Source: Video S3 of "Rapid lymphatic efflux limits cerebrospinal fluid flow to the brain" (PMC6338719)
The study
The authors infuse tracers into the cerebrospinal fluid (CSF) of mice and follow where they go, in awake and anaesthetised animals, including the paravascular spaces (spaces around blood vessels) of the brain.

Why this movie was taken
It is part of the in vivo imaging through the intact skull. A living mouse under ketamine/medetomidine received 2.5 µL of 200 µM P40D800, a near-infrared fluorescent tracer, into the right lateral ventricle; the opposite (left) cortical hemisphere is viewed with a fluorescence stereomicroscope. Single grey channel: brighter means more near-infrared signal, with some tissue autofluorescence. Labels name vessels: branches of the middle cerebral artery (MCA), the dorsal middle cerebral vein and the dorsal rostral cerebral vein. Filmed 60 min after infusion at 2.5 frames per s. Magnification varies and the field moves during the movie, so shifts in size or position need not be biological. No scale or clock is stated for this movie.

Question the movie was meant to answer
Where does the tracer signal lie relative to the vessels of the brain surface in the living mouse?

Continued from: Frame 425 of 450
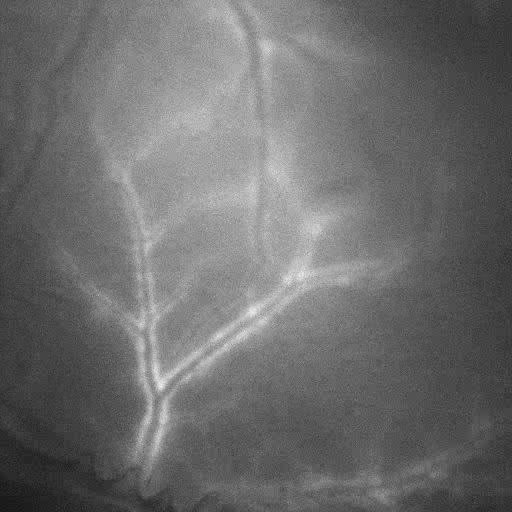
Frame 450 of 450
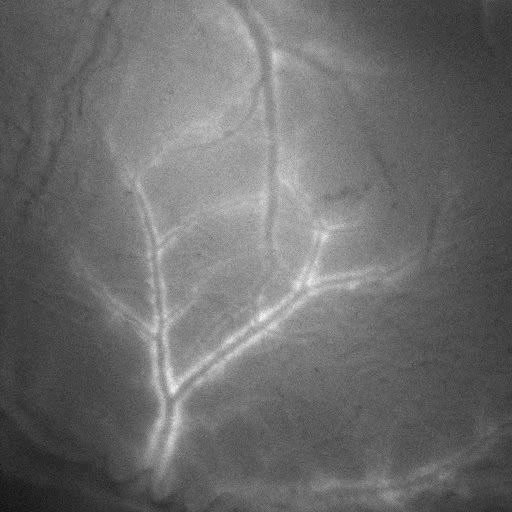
Tracer stays in the same sleeves around the probable MCA middle branch for these last ten seconds, with no front advancing. Focus returns to the shallower distal twigs, whose haze sharpens into narrow bands, while the trunk softens near the lobed tissue. The twigs still look dimmer than the trunk and first fork, so focus alone does not explain the distal fading. Smaller sleeves holding less tracer, or supply from the MCA's base, could.

The dark tributary beside one twig reappears, running into the probable dorsal middle cerebral vein with little edging of its own. The rostral dark line resolves into several winding strands without sleeves, which could be dural or skull vessels or a suture with vessels along it.

In this mouse, then, tracer forms near-continuous sleeves along MCA branches, here roughly 15-40% brighter than the cortex beside them, and thinner deposits beside the vein, only about 6-7% brighter along its straight stretch but brighter at junctions and near crossing twigs. The arterial core is dark only beside its bands and remains brighter than cortex, whereas the vein's lumen is darker than cortex; tracer above or below the artery, or glare from its sleeve, could explain that difference. The movie shows neither flow direction nor whether the sleeves are separate from subarachnoid CSF.

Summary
Cerebrospinal fluid (CSF) carries tracer from the infused right ventricle to the surface of the opposite hemisphere, where by 60 minutes it already lies beside vessels. Over about three minutes the view tours a distribution that does not visibly change. At the start, paired tracer bands flank the darker core of the middle branch of the middle cerebral artery (MCA) through its forks. The dorsal middle cerebral vein is labelled at 21-25 s, and uneven, bright tracer beside its medial part is in view by about 28 s. From about 45 s a saturated store appears at the caudal midline, probably CSF between the hemispheres and the midbrain and cerebellum, though its depth is hidden. The MCA's caudal branch carries similar sleeves (labelled 75-79 s), and the dorsal rostral cerebral vein has thin edges with bright wedges where vessels converge (in view from about 100 s, labelled 108-112 s). From about 117 s the view returns to the probable dorsal middle cerebral vein, then to the MCA trunk. Apparent brightening and fading follow movement, magnification and focus. The movie reveals neither flow speed nor direction. In a slower recording of another mouse from this study, the MCA sleeves lengthened from base to periphery between 19 and 61 minutes and were still strengthening slowly at the end, so the steady pattern here may be slow filling as much as balance.

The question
Tracer lies alongside both surface arteries and surface veins, outside darker lumens, while intervening cortex is dimmer. Sleeves are near-continuous on both sides of MCA branches (frames 1, 236, 450). Tracer also accompanies both named veins, with thinner, weaker edges that become bright near the midline end and at junctions (frames 104, 265, 289). In fields holding both (frames 349, 450), arterial bands rise roughly 15-40% above adjoining cortex and are present on both sides along almost their whole length. The probable dorsal middle cerebral vein's straight edges rise only about 6-8%, on both sides along about a third of its length. Arterial preference is therefore relative, not exclusive, in line with two-photon work in mice, where all pial arteries but only some pial veins had labelled spaces (PMC11291892). The movie clearly answers where tracer lies in this two-dimensional view of one mouse. It only partly identifies the compartment, because depth is unresolved: paravascular space, adjoining subarachnoid CSF and overlapping arterial sleeves cannot be fully separated.

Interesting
1. Perivenous tracer concentrates at tributary junctions and near arterial twigs (frames 265, 326, 349). CSF may pool where membranes are held apart, or arterial sleeves may pass over the vein; elsewhere, labelled pial veins were mostly those near or crossed by arteries (PMC11291892). The pattern is fairly certain, its cause is not. Two-photon stacks with arterial and venous markers, plus early time-lapse, would show which vessel's side labels first.

2. Arterial cores are darker than their bands yet about 10% brighter than cortex, whereas the lumen of the dorsal middle cerebral vein is about 10% darker than cortex (frames 1, 349, 450). Two lobes beside the artery, the usual shape in mice (PMC10351203), could give the bands, with glare or a thin film of tracer brightening the core; alternatively, a full ring looks brighter at its edges, where the light path through it is longest. The difference is measured, the geometry is not. Cross-sectional two-photon imaging with a blood-plasma dye would decide.

3. Twigs of sister MCA branches approach one vein from opposite sides (frame 349). They may join, giving CSF sleeves a link between branches, or dive into cortex. A join is speculative. Angiography and local tracer bleaching or photoactivation could test connection and exchange.

